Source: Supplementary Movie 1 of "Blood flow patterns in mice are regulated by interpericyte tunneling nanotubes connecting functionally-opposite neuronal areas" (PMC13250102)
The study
The authors image the retina of living, anaesthetised adult mice by two-photon microscopy through the sclera. They ask what interpericyte tunneling nanotubes (IPTNTs), thin tubes linking pericytes on separate capillaries, do in blood flow, at rest and during light stimulation.

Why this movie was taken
It illustrates a pair of capillaries joined by an IPTNT and how their blood cell flux is measured. Red is TRITC-lectin injected into the eye, marking the basement membrane of vessels and IPTNTs. Green is fluorescein in the blood plasma; red blood cells do not take it up and appear as dark shadows. The thin red strand between the two vessels is the IPTNT. Line-scan strips are laid over the image, with yellow dots marking individual red blood cells and flux given in RBC/s. Part of the movie is labelled as after light; the study's standard stimulus is a 1 s white flash. A clock starts at 0 sec; frame interval and total duration are not stated. Scale bar 10 µm. The mouse strain for this movie is not stated.

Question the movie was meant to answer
How does blood cell flux compare between two capillaries joined by an IPTNT, and what, if anything, happens to it with light?

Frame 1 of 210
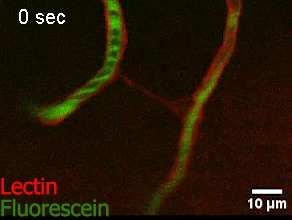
Two retinal capillaries are carrying blood in a living mouse, joined by an interpericyte tunneling nanotube. Lectin outlines the basement membrane around both capillaries and continues along the nanotube, which spans about 24 µm. The tube fans into a forked, triangular foot on the straighter capillary and thins toward the curved one. It holds no detectable fluorescein, so it appears to carry no plasma. The pericyte bodies are not labelled, so which cell sent out the tube cannot be told here, and lectin alone does not separate a pericyte tube from the empty basement membrane of a regressed "string" capillary (PMC12321763).

Earlier work in mouse retina reported synchronised calcium signals in pericytes joined by such tubes (PMC12321763). As contractile cells, they could then adjust the two lumens in a coordinated way when light raises neuronal demand. The experiment asks how red cell flux compares in the linked pair, and whether light changes it.

At time zero both lumens are open to plasma. In the curved capillary, red cells pass in close single file, leaving dark bands in bright plasma; the bands are slanted into streaks where cells move during scanning. The straighter capillary has a narrower plasma column, displaced along much of its upper limb, where one cell or a short train is probably passing. One frame cannot give flux in either.

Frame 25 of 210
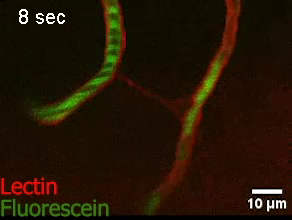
Both capillaries stay perfused at rest but carry their red cells differently. In the curved capillary, dense single-file cells pass throughout the 8 s, with occasional longer plasma gaps, as around the bend at 2 and 6 s. The straighter capillary alternates between nearly continuous plasma and long stretches where fluorescein is displaced. Within these few seconds plasma fills anywhere from about two fifths of its visible length to almost all of it. The displaced stretches change place between frames and at 8 s lie on both sides of a plasma segment near the nanotube's foot, so they are probably passing red cells or short trains, not a fixed constriction.

Shadow length is a poor guide to cell number here, because a cell moving with the scan looks stretched and one moving against it compressed. Fewer cells in the straighter vessel is therefore plausible but unproven without line scans. Neither lumen shows a sustained width change, the nanotube stays intact, and no light is indicated, so this is probably ordinary resting variability.

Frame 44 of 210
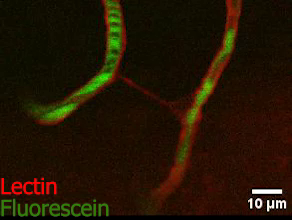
The linked capillaries give one more fresh resting view, still labelled 8 s, with no sign of a coordinated change. In the curved capillary, the limb beyond the bend is nearly filled with cells. The straighter capillary holds plasma over only about a third of its length, with cell shadows above it and around the nanotube's foot.

From the 10 s label to the 12 s label, the red cells in both vessels take up exactly the patterns they had from 0 to 2 s, in the same order. Blood cells could not repeat every position, so the recording is being replayed, and its clock no longer measures new time. The resting record therefore covers about 8 s, in roughly one view per second, and the plasma pockets and cell trains seen again here are not further evidence of variability.

In other microvascular beds, such bunching arises because cells divide unequally from plasma at upstream branches, and because cells queue behind slower ones. That probably explains the genuine swings here, without any pericyte contraction: neither lumen visibly narrows, and the nanotube stays intact.

The last replayed pattern then persists without a clock, so the cells should not be read as stalled. No light or flux value is shown yet.

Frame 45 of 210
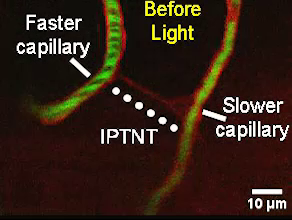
The linked capillaries are now identified as an unequal pair at rest: the authors label the curved one faster and the straighter one slower, before light. The labels do not say whether "faster" means cell speed or cells per second, and no flux value is shown yet.

The curved capillary carries closely spaced red cells around its bend, while the slower one is filled almost end to end with fluorescein, as expected if few cells occupied it at that moment. That fits a lower flux but does not measure it. These are the same cell positions seen at about 4 s, one of the more plasma-filled moments in a vessel whose content swings widely, so the view exaggerates how empty of cells the slower capillary usually is.

Both lumens stay open and the nanotube still joins them, so an imbalance can exist despite the link. It probably reflects different upstream pressure, path resistance or pericyte tone. The rearrangement of cells is a return to that earlier moment, not a flow response.

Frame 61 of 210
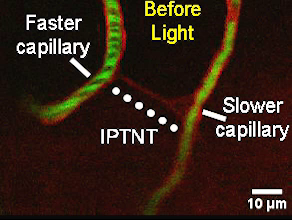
The linked capillaries show no new biology over this interval. Every red cell shadow around the faster capillary's bend, and the nearly unbroken plasma column in the slower one, keeps its place. Cells in a perfused capillary would move on between scans, and both vessels would not stop at once with every cell fixed, so this is a held image rather than stalled flow. It therefore gives no evidence about red cell speed, flux or lumen control, and the resting comparison still rests on the authors' labels.

What those labels allow is limited: they show only that an imbalance exists despite the link. The tube could be reducing that imbalance, helping to maintain it through opposing pericyte tone, or having no effect at rest. Telling these apart would need flux before and after light, and ideally after the tube is cut.

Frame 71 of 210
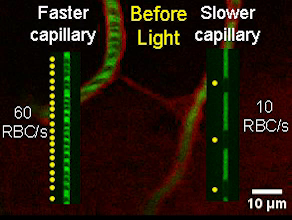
Before light, the two linked capillaries carry very unequal red cell traffic: the line scans give 60 RBC/s in the faster one and 10 RBC/s in the slower one. The faster strip marks 20 closely spaced cells, the slower only three, separated by long runs of plasma. So the labels do reflect flux. In other mouse retinas capillary flux ranged from about 10 to 160 RBC/s (PMC10266089), which would put the slower vessel near the bottom, although another retinal study took 7 to 20 RBC/s as normal (PMC8851476).

Cell speed probably differs too. If the strips share a time scale, each shadow lasts roughly five times longer in the slower vessel, as expected if each marked cell crosses the scan line more slowly. Plasma also fills more of its record, suggesting a lower local haematocrit. Its plasma column is about 1 µm narrower (roughly 3 against 4 µm), so higher resistance could contribute, together with lower driving pressure and uneven cell sharing at an upstream branch.

One short sample per vessel cannot show how stable this imbalance is, or whether pericytes and the nanotube set it. The vessel image behind the strips is still held, so it shows no lumen response.

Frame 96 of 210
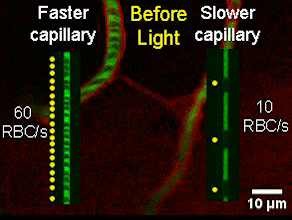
The two linked capillaries show no new behaviour here: the same resting line scans (60 and 10 RBC/s) and the same vessel image are held, so neither flux nor lumen width can be followed over this interval.

The displayed counts do strengthen one earlier inference. Twenty marked cells at 60 RBC/s and three at 10 RBC/s both imply a record of roughly 0.3 s, and the strips are nearly equal in length, so they probably share a time scale. Each red cell in the slower capillary then blocks the plasma signal for about 30 to 35 ms, against well under 10 ms in the faster one. That fits slower cell transit as well as fewer arrivals, unless some long shadows are two cells travelling together.

A third of a second covers only a few heartbeats, and three cells make a rough estimate. The sixfold gap is clear in this sample, but its persistence, and any role of the nanotube, remain untested.

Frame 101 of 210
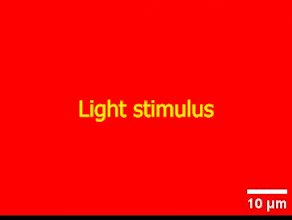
The movie marks the light stimulus here, but neither capillary nor the nanotube can be seen, so this moment gives no evidence of a vascular response. The filled, captioned field is the authors' marker, not lectin spreading or dye leaking from the vessels.

In other retinal work, light changes the activity of photoreceptors and then inner retinal neurons, and signals from these neurons and from glia alter pericyte calcium. A fall in calcium relaxes pericytes and widens the lumen, usually over about a second or more, so flux probably lags behind the flash.

The resting 60 and 10 RBC/s are now the baseline. If both pericytes simply relax, both fluxes could rise. Pericytes joined by such tubes have instead been reported to show opposite capillary diameter changes to light (PMC12321763); one flux could then rise as the other falls, either narrowing or widening the gap. Upstream arteriole dilation could also raise both, so flux alone would not isolate the nanotube's role.

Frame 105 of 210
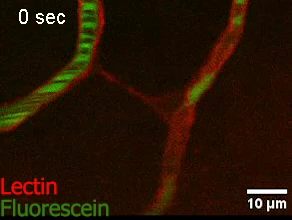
The linked capillaries are both perfused when they reappear after the stimulus marker, with the clock restarted at 0 sec, but one view cannot show a light response. In the faster capillary, red cells still pass in close single file, as evenly spaced bands above the bend and crowded oblique streaks beyond it.

The slower capillary now holds plasma only in short pockets, beside the nanotube's foot and toward each end, with fluorescein displaced over roughly 15 µm stretches between them. That is far less plasma than in the held pre-light view, and could mean more cells are entering. However, similar long shadows came and went at rest, and scanning can stretch a single moving cell, so ordinary uneven cell arrival explains it equally well.

Neither lumen is clearly wider or narrower, and the nanotube is intact. If pericyte tone changes after light, it should appear as a sustained shift over the following seconds, best tested by the post-light line scans.

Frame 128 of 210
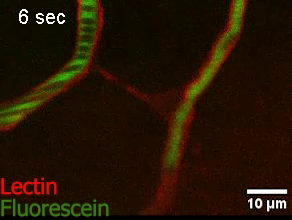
The slower capillary's cell content swings back and forth over the first 6 s of the restarted clock, with no steady drift after light. Cell shadows fill most of it at 0 s, plasma fills about three quarters by the first 2 s view, and a second later shadows again occupy all but its upper end. Plasma then extends down to the nanotube's foot and past it by 4 s, a shadow crosses at the foot at 6 s, and finally plasma runs almost unbroken past the foot, ending only near the lower end. The shadows shift and break up throughout, so cells are still passing. Similar swings occurred at rest, so neither the sparse plasma at the start nor its later return is yet a light response.

The faster capillary also keeps flowing, with a long plasma gap at its bend, still within the 0 s label, then tightly packed cells at 2 s and mixed spacing afterward. Neither lumen shows a sustained width change. Any pericyte response is therefore too small to see here, or has not yet developed. With views about a second apart, most cells pass unrecorded, so a moderate flux change could be missed.

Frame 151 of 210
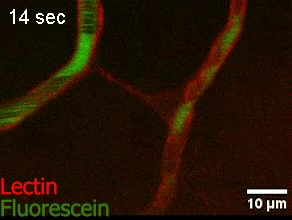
Both linked capillaries keep carrying red cells through 14 s, but neither settles into a clearly altered flow state. In the slower one, cell shadows fill most of the lumen around 8 s, and plasma runs nearly unbroken past the nanotube's foot through both views at 10 s. Shadows return at 12 s, plasma fills the vessel end to end again at 14 s, and a second later only short plasma pockets remain. This coming and going matches rest and probably reflects uneven cell delivery from upstream.

The faster capillary carries a dense train at 10 to 14 s. The limb above the bend shows mostly seven or eight cell bands per view, against three to six at rest, so these views give no sign that its cell traffic has fallen. The view is enlarged about 1.3-fold since rest and scan settings may differ, so band number cannot be read directly as flux. A plasma gap roughly 10 µm long then appears at the bend, still within the 14 s label, with packed cells on both sides. A gap this brief suggests a momentary lull in cell arrival, not a stall.

Neither lumen visibly changes width, so a pericyte response, if present, is subtle; flux still needs the post-light line scans.

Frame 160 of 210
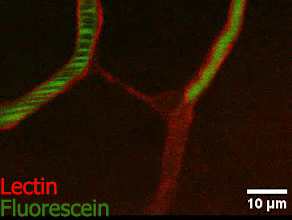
Up to 16 s, both linked capillaries keep passing red cells, still without a settled response to light. In the slower one, cell shadows first fill nearly the whole lumen, leaving short plasma pockets near its ends. Plasma then runs unbroken for almost 30 µm down to the nanotube's foot, with fluorescein displaced from there downward. That sharp boundary could suggest a pericyte constriction at the foot, but the wall does not visibly pinch there, and plasma has crossed this point repeatedly. A cell train, or one cell stretched by moving with the scan, is more likely.

In the faster capillary, the plasma gap at the bend gives way to closely and fairly evenly spaced single cells, confirming that the gap was brief and not a stall.

The nanotube stays intact. The clock then disappears while the last cell pattern persists, so this is probably a held image, as before light. No post-light flux is shown yet.

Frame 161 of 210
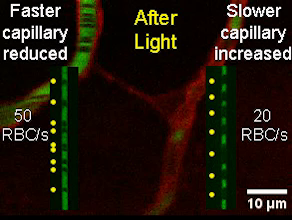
After light, the linked capillaries are reported to shift in opposite directions: the line scans give 50 RBC/s in the faster one, down from 60, and 20 in the slower one, up from 10. The stated gap shrinks from sixfold to 2.5-fold while the pair's total stays at 70, as if red cells were redistributed. The faster strip now shows sparser shadows with longer plasma runs, and the slower one frequent shadows with short plasma pockets; cells occupy over half of its record, against about a third before. Local haematocrit therefore probably fell in one and rose in the other.

Upstream dilation alone would tend to raise both fluxes. Opposite pericyte tone, coordinated by calcium through the nanotube, could explain this, but so could altered cell sharing at an upstream branch or resting variability. The vessel view behind the strips has the cell pattern seen at 0 s after light, so it shows no lumen response at the time of the scans, and only one sample per condition is shown.

The seven marked cells at 20 RBC/s imply about 0.35 s, close to the resting strips. The nine at 50 RBC/s imply only about 0.18 s on a strip just as long, so that record may cover less time, or the stated flux may come from a longer one.

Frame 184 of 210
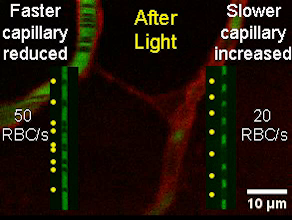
The two linked capillaries show no further change: the post-light line scans (50 and 20 RBC/s) and the vessel image behind them are held, with every cell shadow and the plasma pocket below the nanotube's foot fixed in the pattern of the restarted clock's 0 s label. Whether the redistribution lasts, or either lumen changes, cannot be judged here.

Every clear shadow in the faster capillary's post-light strip carries a mark, so missed cells do not explain why nine marks sit beside 50 RBC/s. If that strip has the same time scale as the resting ones, its nine cells give nearer 30 RBC/s and the slower capillary's seven nearer 25. The directions of change would stand, but the unchanged total of 70 would not.

In the slower capillary, cells now arrive much closer together and fill a larger share of the lumen. Their shadows are also shorter on the strip, typically by about a third, so on a shared time scale each cell crosses in about 20 ms instead of about 30 ms. If the stated 20 RBC/s sets the scale instead, it is nearer 25 ms. Its rise thus probably combines denser cell supply with somewhat faster passage, which fits altered sharing upstream or lower local resistance, with or without pericyte tone as the cause.

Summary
Two retinal capillaries are joined by an interpericyte tunneling nanotube, a lectin-lined tube about 24 µm long with no detectable plasma inside. Earlier work reports calcium exchange between its pericytes and opposite capillary diameter changes to light (PMC12321763). At rest, one capillary carries dense single-file red cells, while the other alternates between plasma and long cell shadows. The resting record covers about 8 s; views labelled 10 and 12 s repeat those from 0 to 2 s. Line scans then give 60 and 10 RBC/s.

After the light stimulus the clock restarts. Up to 16 s, with no repeated views, both vessels keep flowing, and the slower one's plasma content swings as widely as at rest. The post-light line scans give 50 and 20 RBC/s, so the sixfold gap falls to 2.5-fold. The strips' own timing is not stated, and the vessel images behind them are held from earlier moments. The post-light view is magnified about 1.3-fold; allowing for this, neither lumen clearly changes width, though changes below about 0.4 µm would be missed, and the nanotube stays intact. Opposite pericyte tone could explain the shift, but no pericyte activity is shown.

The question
The movie answers partly. Before light, red cell flux is unequal despite the nanotube: 60 against 10 RBC/s (frames 71 to 96). After light, the stated flux of the faster capillary drops to 50 and that of the slower rises to 20 (frames 161 to 184), so the pair becomes less unequal.

The slower vessel's rise is supported by its marked cells, three then seven. The faster vessel's fall is supported in direction by its strip, 20 then nine, but nine cells do not fit 50 RBC/s at the same time scale. Its time-lapse views do not show a fall: its limb above the bend averages about six cell bands per view after light against four before, though magnification and scan settings limit that comparison. With one pair, one short sample per condition, and no unstimulated or cut-nanotube control, neither light nor the nanotube is shown to be the cause.

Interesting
1. The slower capillary's red cells pass closer together after light and occupy over half of the scan record, against about a third before. Each shadow also shortens by about a third if the strips share a time scale. Both local haematocrit and cell speed may rise, suggesting altered cell sharing at a branch plus somewhat faster flow. Confidence is moderate for occupancy, low for speed. Longer scans along both vessels and their upstream branch would measure speed, spacing and flux separately.

2. The nanotube ends in a forked, triangular foot on the slower capillary but thins toward the faster one. The shape is clear. In rodent retina such tubes are described as asymmetric, with a closed end-foot on the distal pericyte's process (PMC11572754), but which end this foot represents is a guess. Labelled pericytes and electron microscopy would show which cell it belongs to and exclude a regressed capillary strand; cutting it would test for recoil.

3. Plasma fills from about two fifths to nearly all of the slower capillary at rest, and from about a seventh to all of it after light, changing within a second or so. This is clear, and line-scan samples of about 0.3 s could therefore mistake resting variability for a response. Continuous scans over many flashes and sham trials would test this.

